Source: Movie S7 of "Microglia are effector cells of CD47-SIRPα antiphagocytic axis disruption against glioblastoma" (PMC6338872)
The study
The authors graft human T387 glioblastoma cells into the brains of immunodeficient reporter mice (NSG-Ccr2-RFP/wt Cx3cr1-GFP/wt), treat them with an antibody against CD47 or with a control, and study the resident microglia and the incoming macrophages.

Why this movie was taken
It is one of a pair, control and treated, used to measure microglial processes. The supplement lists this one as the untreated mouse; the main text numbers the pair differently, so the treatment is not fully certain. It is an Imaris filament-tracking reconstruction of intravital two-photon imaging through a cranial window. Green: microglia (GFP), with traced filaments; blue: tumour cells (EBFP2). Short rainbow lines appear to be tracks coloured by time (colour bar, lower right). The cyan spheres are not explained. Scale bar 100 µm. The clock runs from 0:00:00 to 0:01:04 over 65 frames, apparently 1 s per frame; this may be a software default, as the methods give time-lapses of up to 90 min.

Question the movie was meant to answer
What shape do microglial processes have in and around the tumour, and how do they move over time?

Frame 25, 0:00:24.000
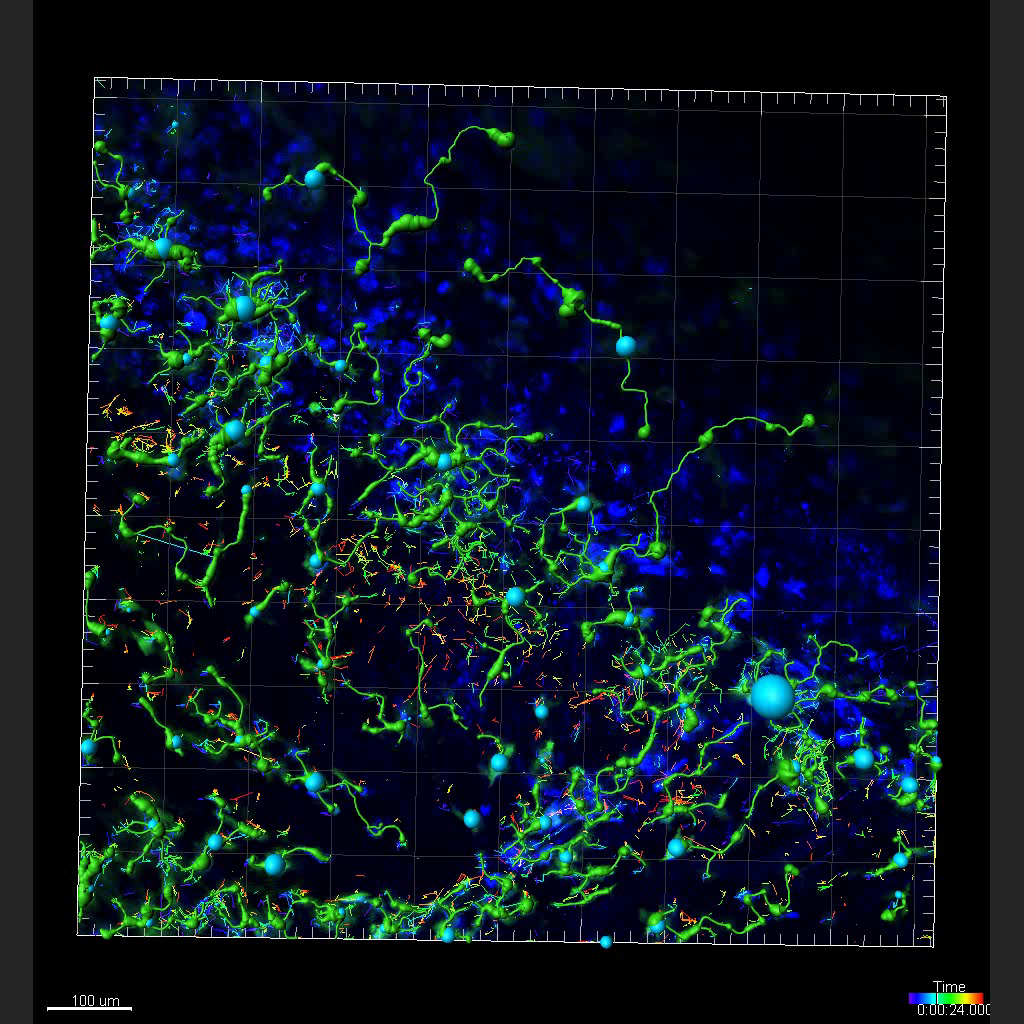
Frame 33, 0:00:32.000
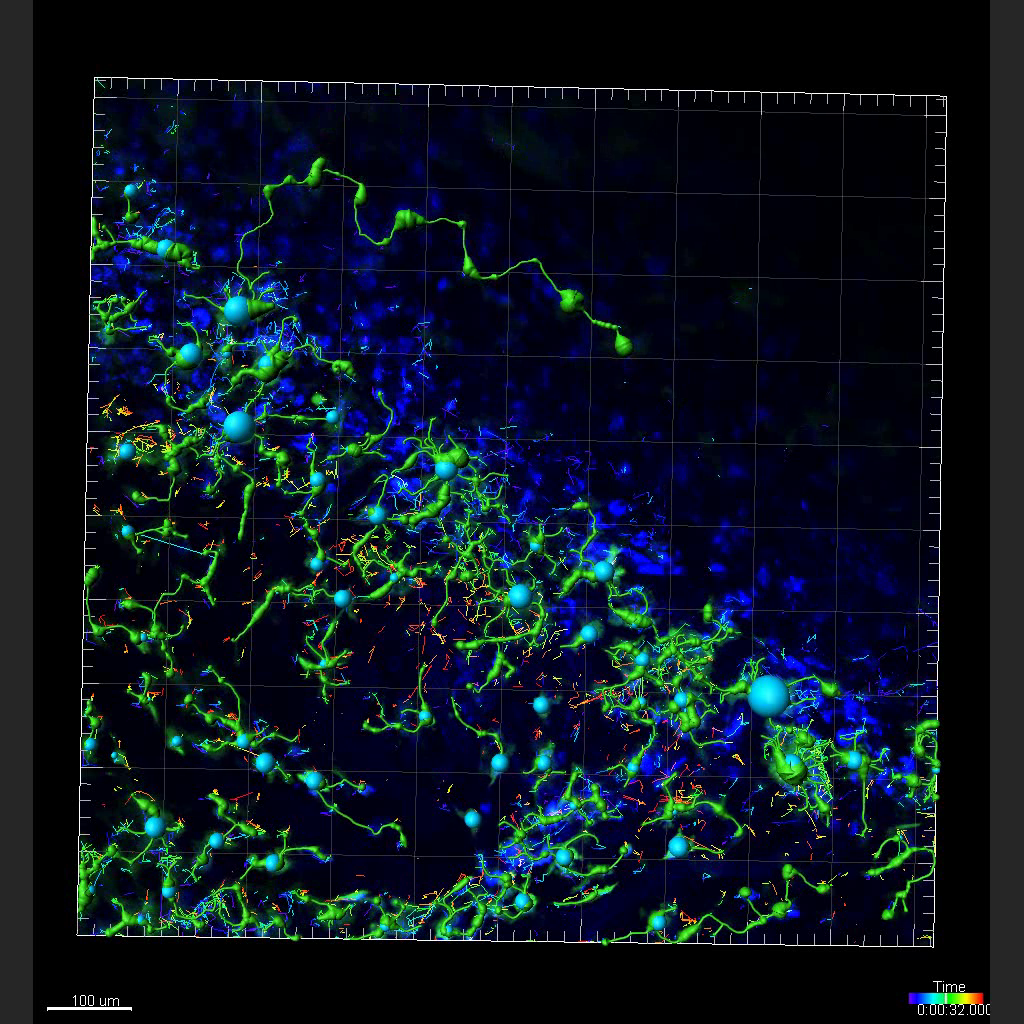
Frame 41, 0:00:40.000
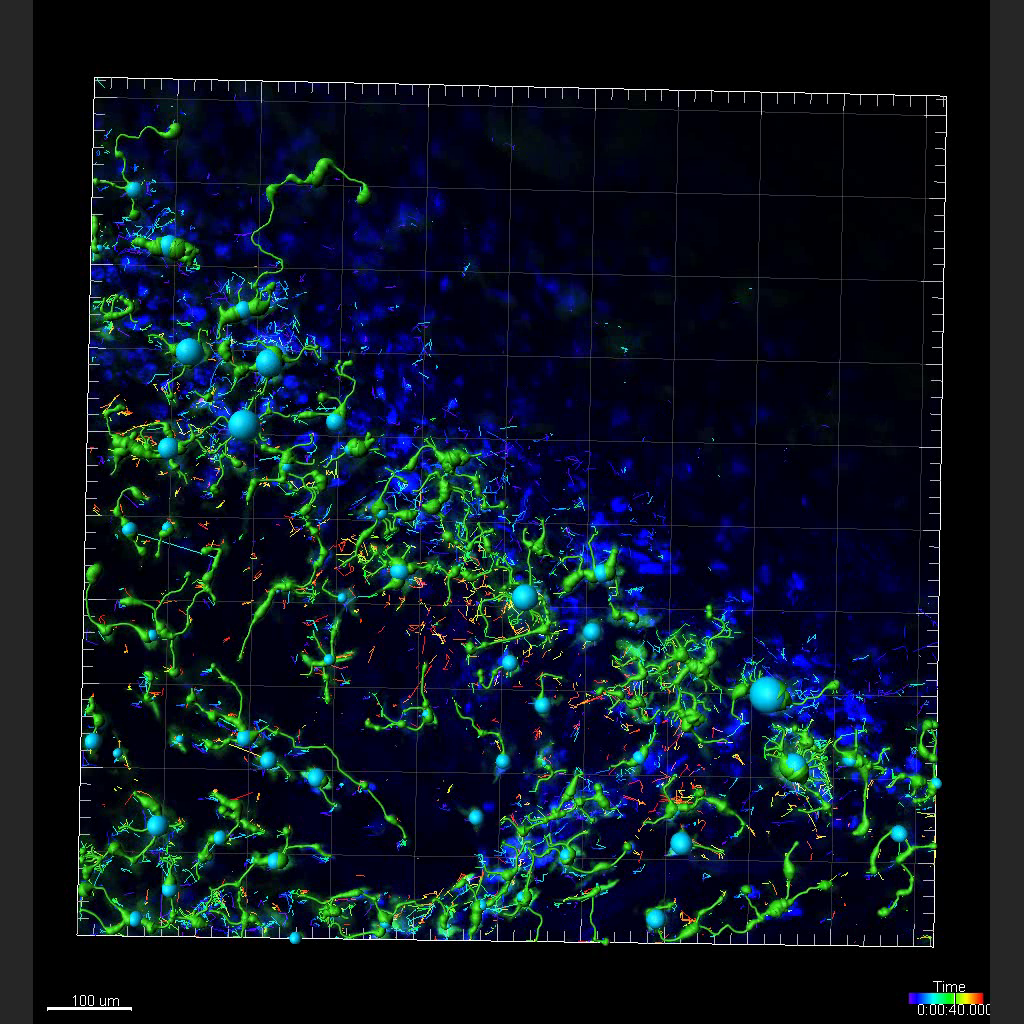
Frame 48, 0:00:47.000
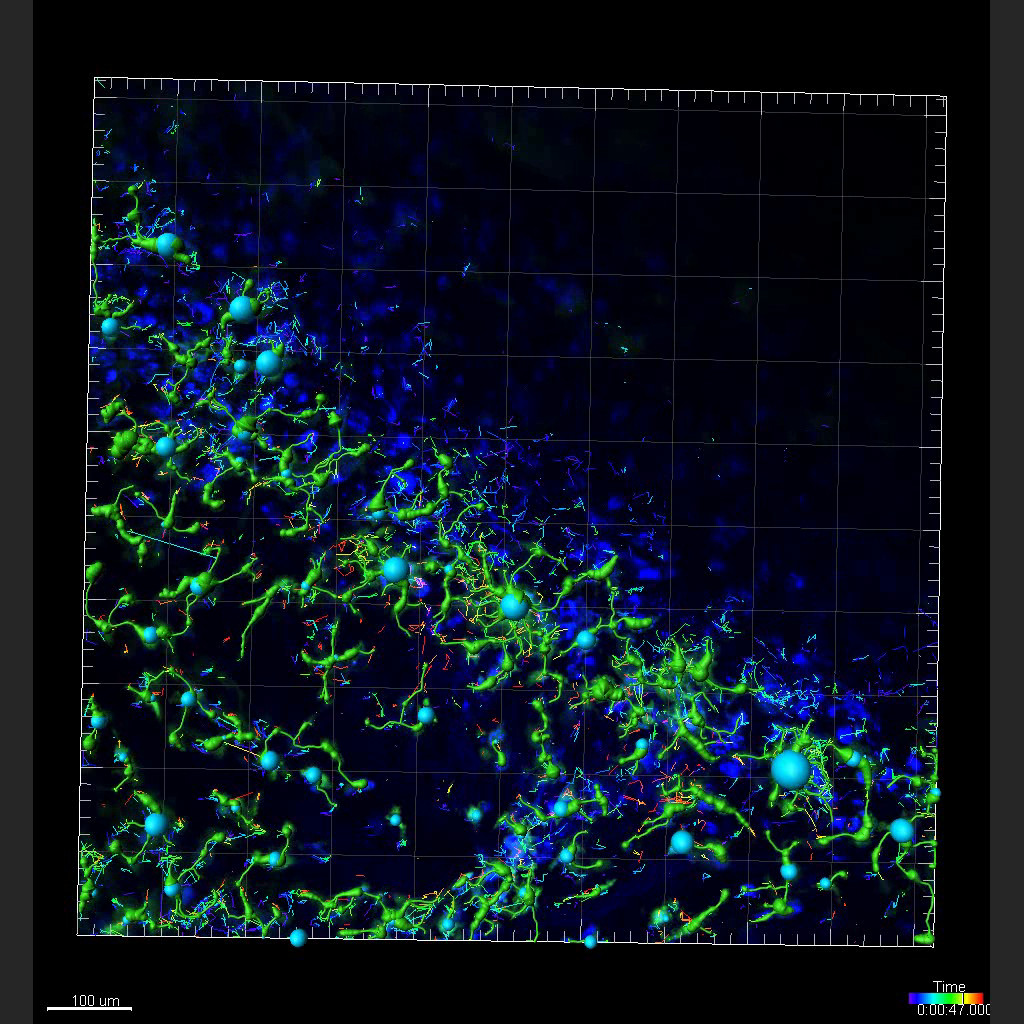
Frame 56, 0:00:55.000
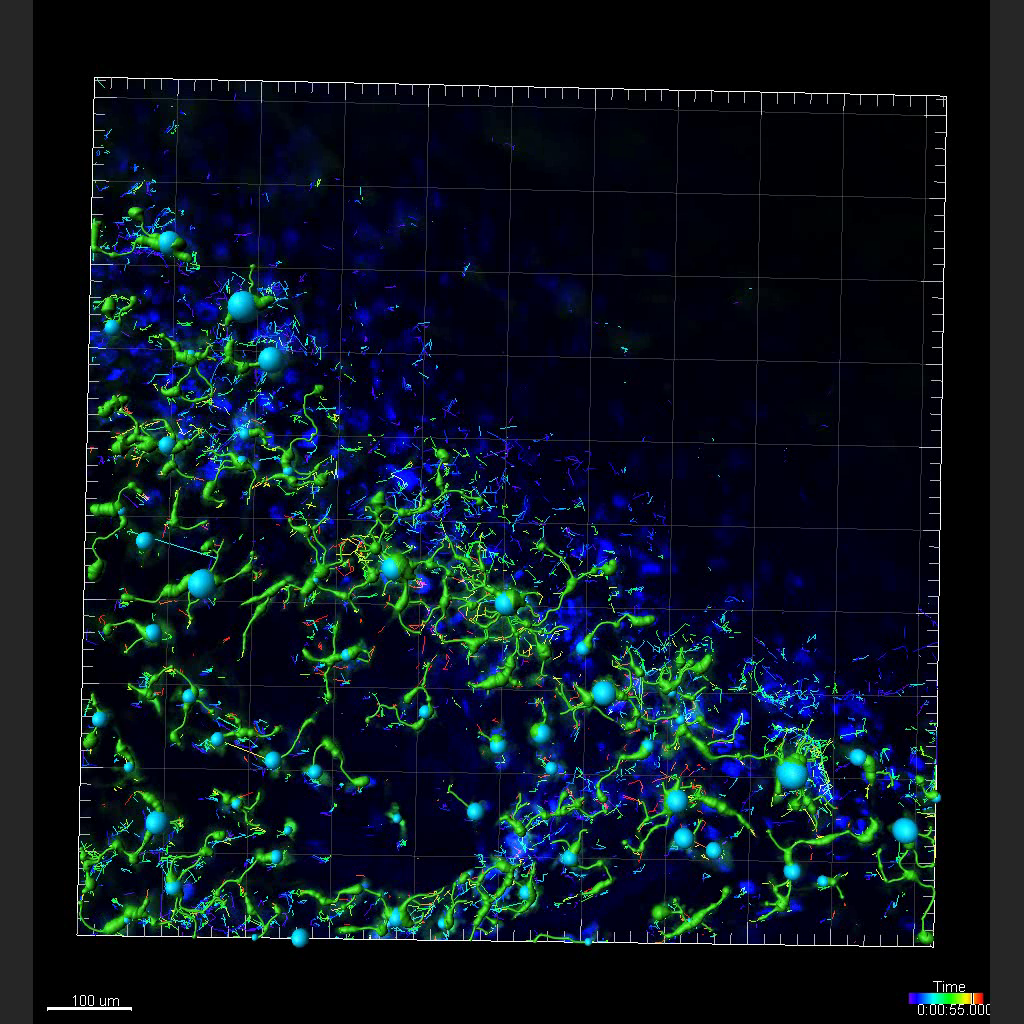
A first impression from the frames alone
The zone of detected microglia sweeps out of the graft toward tumour-poor tissue. Seen: traced microglia drop out first deep in the graft, then on the tumour-facing margin, while thick arbors come up on the tumour-poor side. Early-coded tracks are left behind on the tumour side, and late-coded tracks already lay where arbors appear later. EBFP2 shifts the same way. Inference: a drifting or tilting focal plane is likeliest, because two unrelated reporters move together and no soma is seen travelling. A real redistribution of microglia, or a change in Cx3cr1-driven GFP with distance from the tumour, could still be hidden under it. Either way, any process measurement pooled over time mixes different cells and tumour zones.

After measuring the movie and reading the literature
The microscope plane moves through the tumour edge
In the one field that shows it, microglia seem to sweep out of the tumour, but the imaged plane is most likely travelling through a sloping tumour edge; the unprocessed images of that field are in another movie captioned with the opposite treatment.

First, what could not be tested: there is no depth landmark, z metadata or raw stack, and cells staying in place were judged by eye, not counted. The cause below is therefore inferred, for one field.

Microglia at the edge of this glioblastoma graft seem to abandon the tumour. The displacement is real in the pixels. Traced filaments move on average 113 µm towards tumour-poor tissue over 65 frames, and their tumour-side edge almost 190 µm. The tumour's own EBFP2 signal moves the same way, by about 178 µm.

Filaments can mislead, so raw pixels were needed. Movie S3 supplies them: it is a magnified crop of the same dataset. Its tumour channel matched S7 at one position in 8 of 8 frames searched, at the scale predicted by the scale bars, and the arbors agree by eye. There too GFP and EBFP2 fade in the upper right and rise in the lower left, which argues against bleaching as the main cause, although total green does fall.

In S3, cells inspected do not travel. They sharpen, change outline and vanish in place, as successive tissue sections would. Similarity between frames falls from 0.92 to 0.07 over 64 frames. Movie S1, a confocal series with true time stamps, keeps 0.76 at 192 frames by the same measure. The three other two-photon movies opened, S5, S6 and S8, also replace their scenes, but a directional sweep was not measured in them. The simplest reading is a plane passing through a sloping margin.

Blobs in S3 and S6 are 9-14 µm wide and last 13-17 frames, very roughly one micron of depth per frame. Many are cut off by the ends of the series, and S5 does not fit this ratio. Drift or a z-series displayed as time remain nearly equal. Methods give 1-µm steps for volumes; legends state 60 and 90 min series, and S6 breaks between frames 17 and 18, as after refocusing.

The paper uses this pair for process number, straightness and speed; the passages read mention no depth drift. If Fig. 5C was computed from the movies as shown, process movement includes structures entering and leaving the plane. The effect on the published comparison was not tested. Separately, the supplement labels S3 anti-CD47 treated and S7 untreated, though they show one field. At least one caption is wrong; a numbering slip would suffice.

The observation is confirmed, the moving-plane interpretation is supported, and nothing measured calls for a biological sweep.

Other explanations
1. Real microglial or tumour redistribution as main cause (about 3%). For: both could move outward. Against: EBFP2 moves as far as or further than GFP, cells seen change in place, turnover is near complete in 3 other movies. Not excluded by any depth landmark.
2. Cx3cr1-GFP falling near tumour (about 1%). Against: EBFP2 falls in the same corner and both rise in the opposite one.
3. Bleaching, scatter or loss of immersion liquid as main cause (about 5%). For: total S3 green falls from 6.6 to 2.5; S6 goes dark from one side at its end. Against: lower-left S3 signal rises.
4. Lateral drift as main cause (about 2%). For: registration gives about 40 px, roughly 16 µm, in S3. Against: the centroid shifts are 110-180 µm, and turnover remains after registration.
5. Filament-tracing artefact as sole cause (about 1%). For: long jumping strands in frames 17-32 look like tracing errors. Against: raw pixels show the shift.

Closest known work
PMC6338872 (passages opened): source paper, same data; sweep not described in what was read.
PMC9798303 (passages opened), nearest in biology: two-photon Cx3cr1-GFP in glioma; core TAMs amoeboid, peripheral ones larger with thick branches. Same: shape depends on position at the margin, so a moving plane would change it. Differs: no moving zone in the passages read.
PMC6375955 (passages opened): glioma border imaged as time-lapse z-stacks of the whole visible tumour. Same: margin imaging. Differs: volumes, tumour nuclei.
PMC3543396 (search abstract only, not opened): tissue-motion artefacts in two-photon imaging of living mice.
What is left as new: no biology. Only that this movie mixes depths, and the S3/S7 identity with conflicting captions; one open-PMC search found no correction notice, which does not exclude one.

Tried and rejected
- Unregistered correlations and S8's inset region: fixed overlays and lateral drift distort them (S8 inset blue stays at 0.92); replaced by registered and best-shift measures.
- Blob duration as proof of a 1-µm z-stack: rejected. Many blobs are cut by the series ends, S5 does not fit, its pixel size is unknown, and drift at a similar rate would look the same.
- S6 as one unbroken z-stack: rejected by its break at frames 17/18.
- Frame-index match of S3 to S7 (odd frames only): exact in 22 of 33, within 2 frames in 27 of 33; S7 frames 61-65 match S3 frame 59 best, frames 5, 11, 19 and 63-65 miss by 4 or more. The place match is firm; the time match is good in mid-movie only.
- S2 and S4 unopened (limit of five).

